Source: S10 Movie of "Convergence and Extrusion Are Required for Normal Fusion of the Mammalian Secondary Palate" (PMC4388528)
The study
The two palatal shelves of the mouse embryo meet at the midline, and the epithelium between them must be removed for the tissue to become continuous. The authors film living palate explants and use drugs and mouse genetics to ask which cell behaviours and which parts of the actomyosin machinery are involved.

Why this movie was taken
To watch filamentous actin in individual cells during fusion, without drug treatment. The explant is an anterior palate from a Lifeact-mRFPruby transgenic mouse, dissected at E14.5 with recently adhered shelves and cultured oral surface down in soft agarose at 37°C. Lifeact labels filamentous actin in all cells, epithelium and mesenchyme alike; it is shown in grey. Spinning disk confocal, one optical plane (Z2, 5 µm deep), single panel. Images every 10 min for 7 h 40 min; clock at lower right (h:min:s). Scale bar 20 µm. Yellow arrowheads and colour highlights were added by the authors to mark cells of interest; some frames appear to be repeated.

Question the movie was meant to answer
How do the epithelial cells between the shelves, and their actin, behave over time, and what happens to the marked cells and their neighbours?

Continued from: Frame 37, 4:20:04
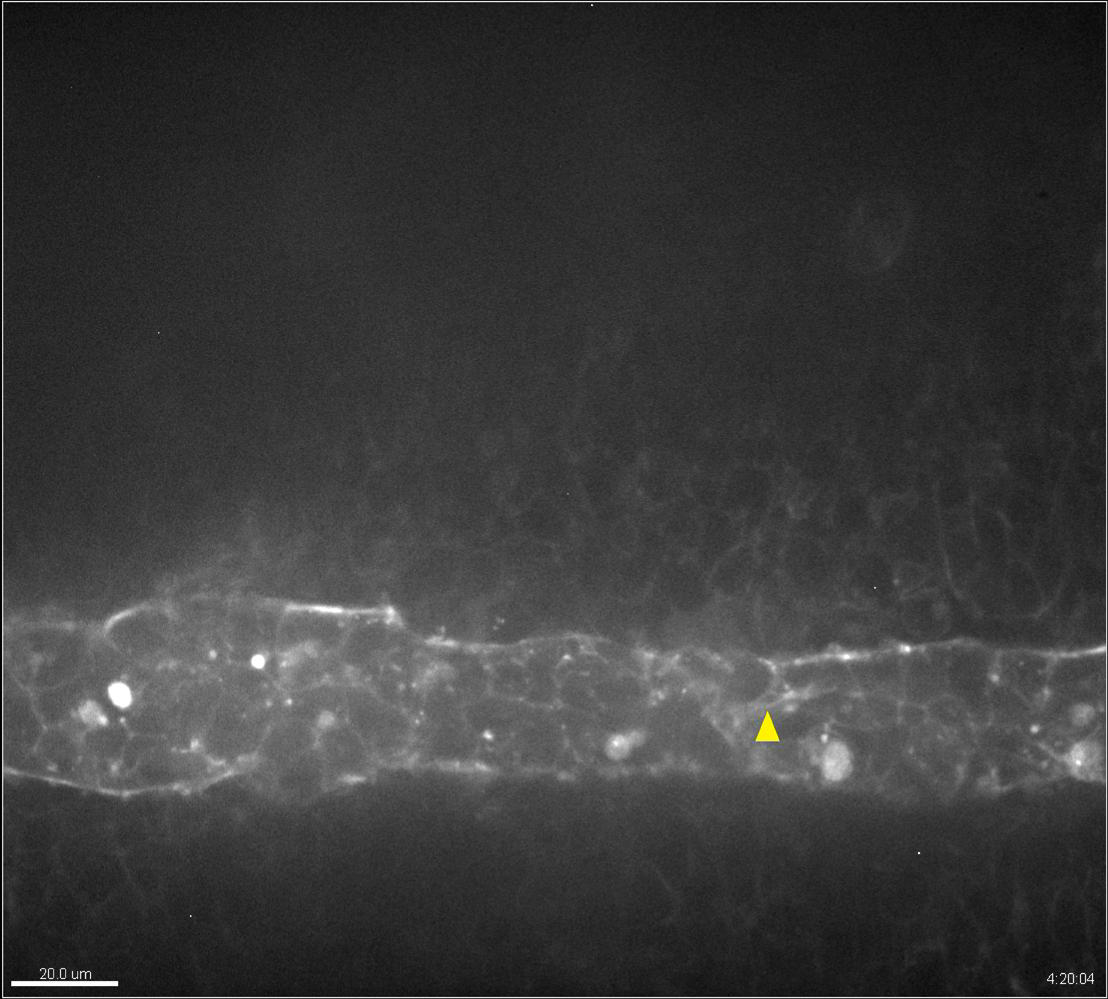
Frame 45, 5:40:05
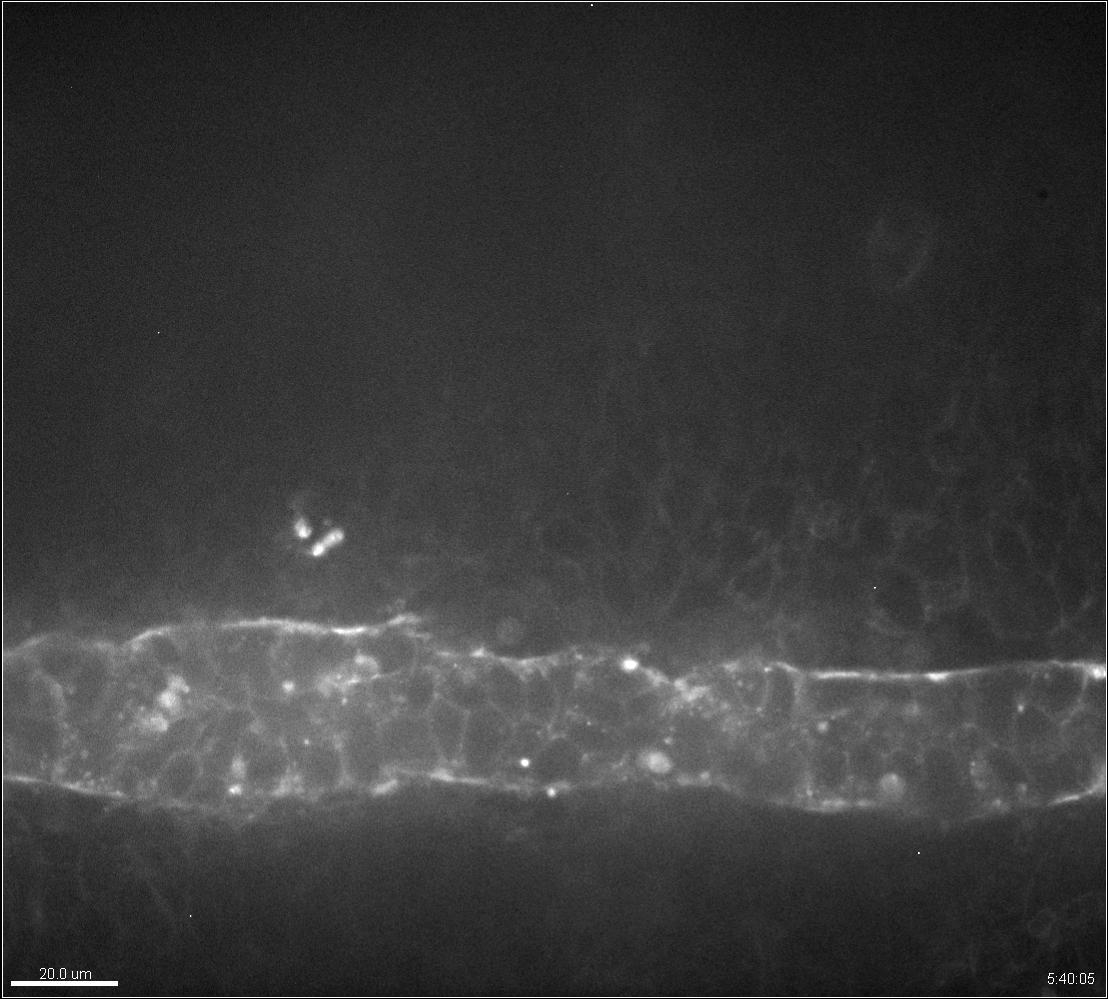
The epithelium appears to be losing individual cells without narrowing further: it stays about 24 µm wide mid-field and 34 µm at the bulge.

At the first arrowhead, the inturned actin strands give way to a compact bright body by 4:30, which dims and rounds by 4:50. The site therefore more likely held a condensing cell than just a contractile junction. In the bulge, puncta gather into an intense cluster at the second arrowhead by 4:50, form an upright, blebby body at 5:00-5:10, then spread along a strand by 5:30. This resembles a cell contracting and fragmenting, possibly during extrusion, but its exit is not captured.

Older bodies also change: a compact one becomes grainy fragments after 4:50, while a large rounded one fades, through breakdown or movement out of plane. Around them, polygonal cells remain connected, consistent with neighbours sealing the sheet. A cluster of fragments appears abruptly in the mesenchyme at 5:20, about 12-15 µm beyond the border, and is a few separate bright pieces by 5:40. It was absent at 5:10, so it probably entered this plane from another depth; it may be a dying cell, but nothing links it to the epithelium.

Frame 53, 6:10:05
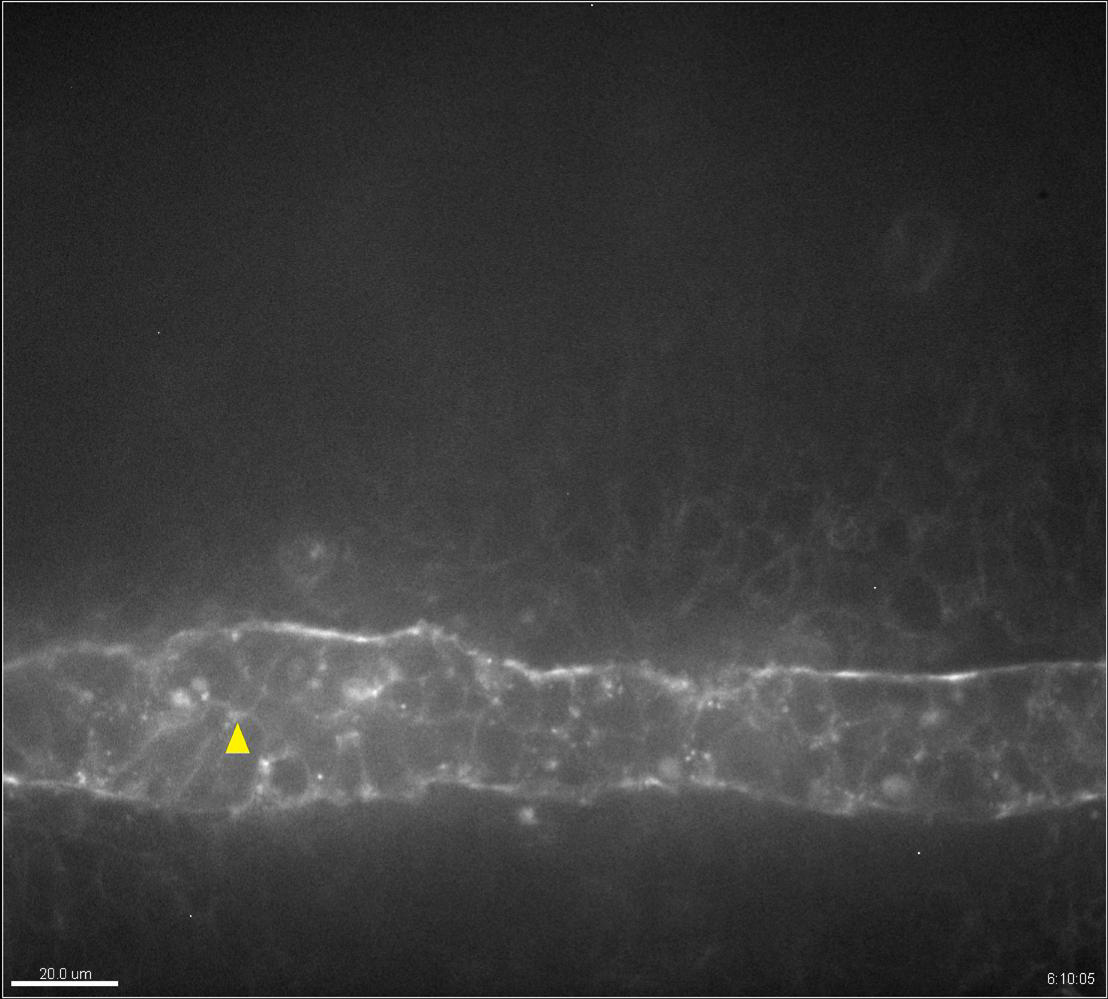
The epithelium forms another rosette in the bulge, while its overall width barely changes. By 6:00 six highlighted cells radiate around a small cell profile about 6 µm wide, some stretched toward the mesenchymal borders. At 6:10 their borders converge on a small, faint actin spot at the arrowhead. This fits a central cell shrinking within the plane as neighbours close over it, probably a step toward extrusion, although they could be exchanging contacts around a shared vertex. Its exit is not seen.

Nearby, a rounded cell about 7 µm across gains a distinct cortical ring by 6:00, perhaps before division or loss. The older blebby body condenses at 5:50, then becomes diffuse. The border cable reconnects across the step beside the bulge, so its gaps can be repaired.

The mesenchymal fragments become a grainy round body, then fade; a motile cell or movement out of plane is also possible. A new body lies just outside the opposite border by 6:00, but its origin is uncertain.

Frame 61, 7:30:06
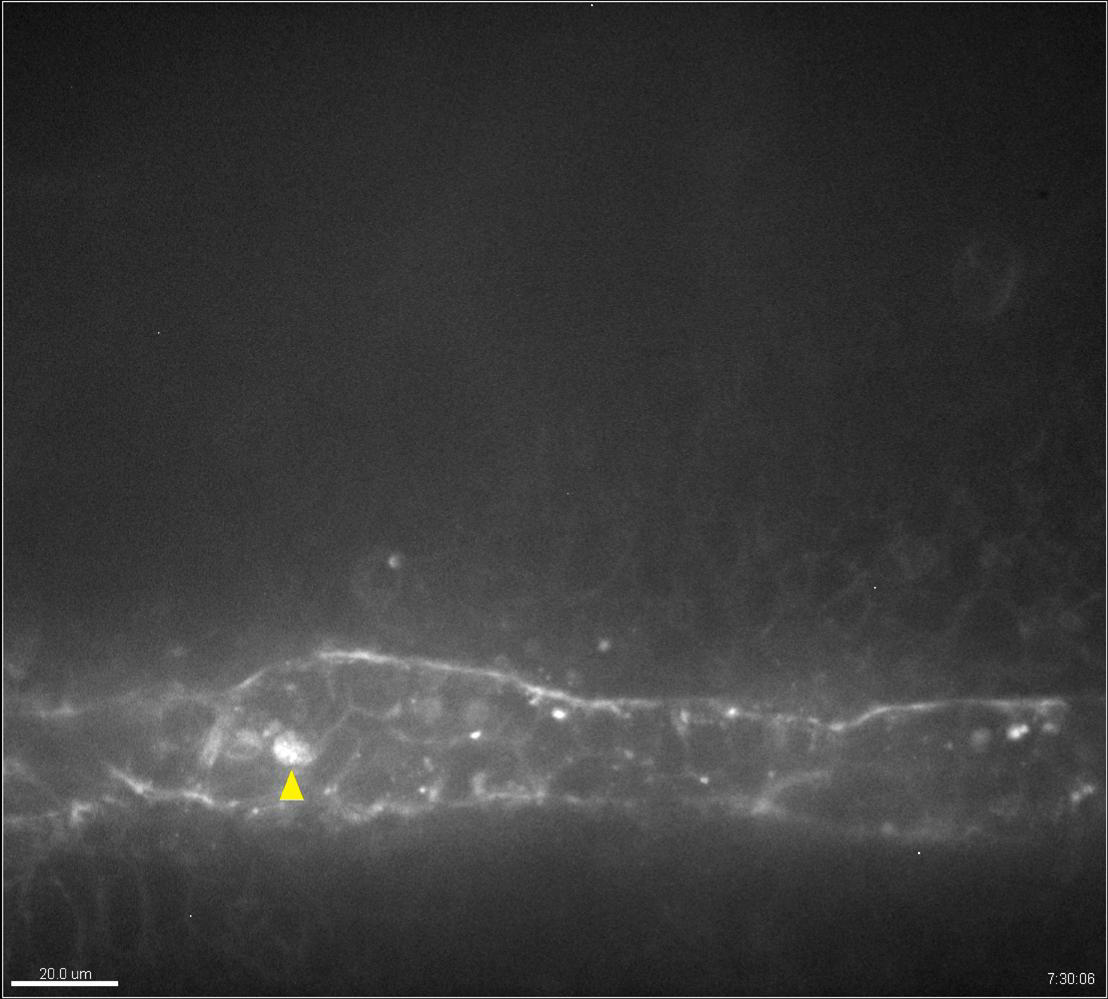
The rosette has ended in a strongly contracting, blebbing cell, which favours cell loss at its centre over a simple neighbour exchange. The faint actin spot spreads into a few strands by 6:20, then gives way to an intense, lobed body about 9 µm wide by 6:40. It rounds and condenses to about 7 µm by 7:20-7:30. Actomyosin probably drives this contraction, as in extruding or apoptotic cells elsewhere. The body is still among epithelial cells at the end, so exit is not shown, and it could have entered this plane from another depth.

Narrowing resumes: the epithelium falls from about 22 to 19 µm mid-field and 34 to 30 µm at the bulge, with stronger pinching beside it. A fibrous actin strip appears at that edge by 7:20, perhaps helping separate the bulge as an island, though the seam has not visibly broken.

In the mesenchyme, the grainy body condenses by 6:40, splits and dims, so cell death now seems likelier than a motile cell.

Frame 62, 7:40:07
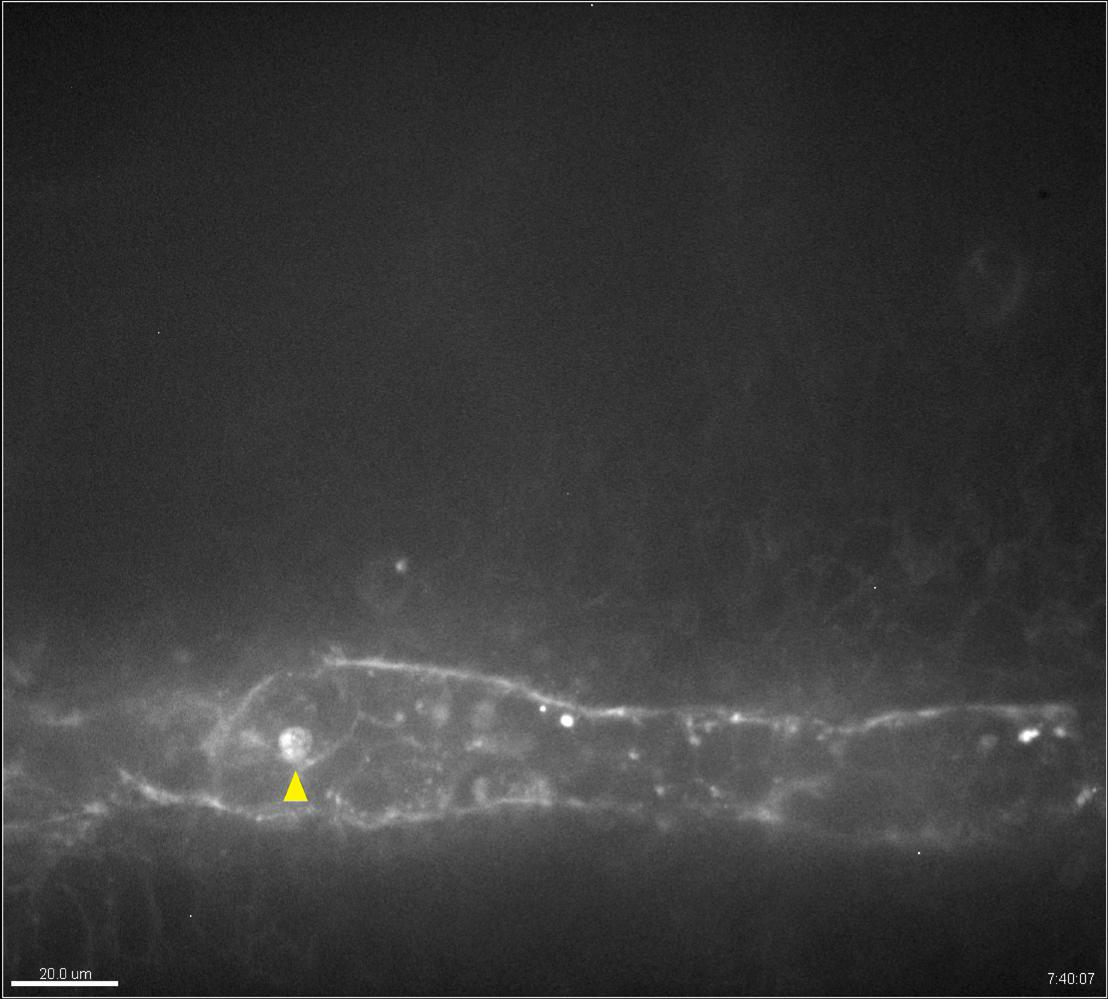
The contracting cell at the former rosette has rounded into a compact sphere, while the epithelium around it stays joined. In 10 min its lumpy, blebbed outline becomes smooth and shrinks from about 7 to 6 µm, with grainy F-actin filling it rather than forming a cortical ring. This looks like a late stage of condensation, probably in a dying or extruding cell. A curved neighbour junction still runs to its lower edge, so it ends the movie within the sheet and its exit remains unproven.

At the pinched edge, the straight fibrous strip gives way to a smoother arc running from the border cable toward the opposite border. Neighbouring cells are probably rounding off the bulge's end, a plausible prelude to an epithelial island, although the seam is not visibly severed. Width holds near 19 µm mid-field and 30 µm at the bulge. Nearby, one bright body rounds up and another disappears, through breakdown or movement out of plane.

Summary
Palate fusion requires two epithelial surfaces to become one tissue, which is then removed so the mesenchyme can join. Here the epithelium first converges and merges. At 0:00 F-actin bands, probably apical, line each shelf surface with stretched cells, perhaps periderm, between them. The bands draw together by 0:50, break down from about 1:00 and are gone by 3:20, leaving one sheet of polygonal cells. F-actin becomes most continuous along the two mesenchymal borders from about 2:20. Mid-field width falls from about 52 µm at 0:50 to 40 µm at 1:50 and 28 µm at 3:30, holds near 24 µm from 4:20 to 6:10, and ends near 19 µm. Intercalation, border contraction, cell loss, mesenchymal pressure and depth drift could each contribute.

Meanwhile cells gather into rosettes (0:40-1:10, 3:30, 6:00-6:10), and rounded or blebbing bodies appear throughout. All three rosette sites later hold a bright body: small ones at the first and second, a large contracting one at the last. The seam thins but is not cleared.

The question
The movie answers it partly. Epithelial cells do not stay as two fixed layers: they mix into one sheet, form rosettes and keep junctional contact as the sheet narrows. Marked neighbours surround a small actin-rimmed profile that becomes an intense focus (0:40-1:10), a site 2-3 µm wide (3:30), or a small profile that gives way to a faint actin spot (6:00-6:10). Bodies 2-3 µm wide follow at the first site (2:10-2:30), one of about 2 µm at the second (4:00), and an intense blebbing body at the last (6:40-7:40). This sequence supports contractile cell extrusion but does not prove it, because no cell is followed out of the layer. Bodies alone are weak evidence: they are also abundant in the study's movie at this depth with myosin inhibited by blebbistatin. Lifeact shows neither death nor myosin activity, and one plane hides vertical movement. Shelf origin is unmarked.

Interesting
1. F-actin bands dissolve where the shelves meet, while cables strengthen along the mesenchymal borders. The cells may lose apical polarity and shift contractility toward their basal side. The change in actin pattern is fairly clear, its cause is not. Staining for ZO-1, phospho-myosin and laminin over time, and laser-cutting the cables, would test this.

2. Each rosette precedes a bright body at its centre. Neighbours may start squeezing before the central cell dies, or respond to early death signals. In mouse palate, deleting BAX and BAK removes nearly all extrusion, yet the seam still clears (PMC9188751), so most extrusion there may depend on death. Confidence is low to moderate: only the last body is cell-sized, and it could have entered from another depth. Z-stacks with mosaic membrane labels and a caspase reporter, with and without caspase or myosin inhibitors, would give the order.

3. The seam thins unevenly: a bulge stays about 30 µm wide while an actin arc rounds off its pinched end (7:20-7:40). Islands may form where an actin arc closes across the seam. No break is seen here, but in the study's untreated Lifeact movie 20 µm deep the seam does break, leaving actin-edged segments with rounded ends. Confidence is low for this site. Longer, deeper imaging and ablation of the arc would test this.

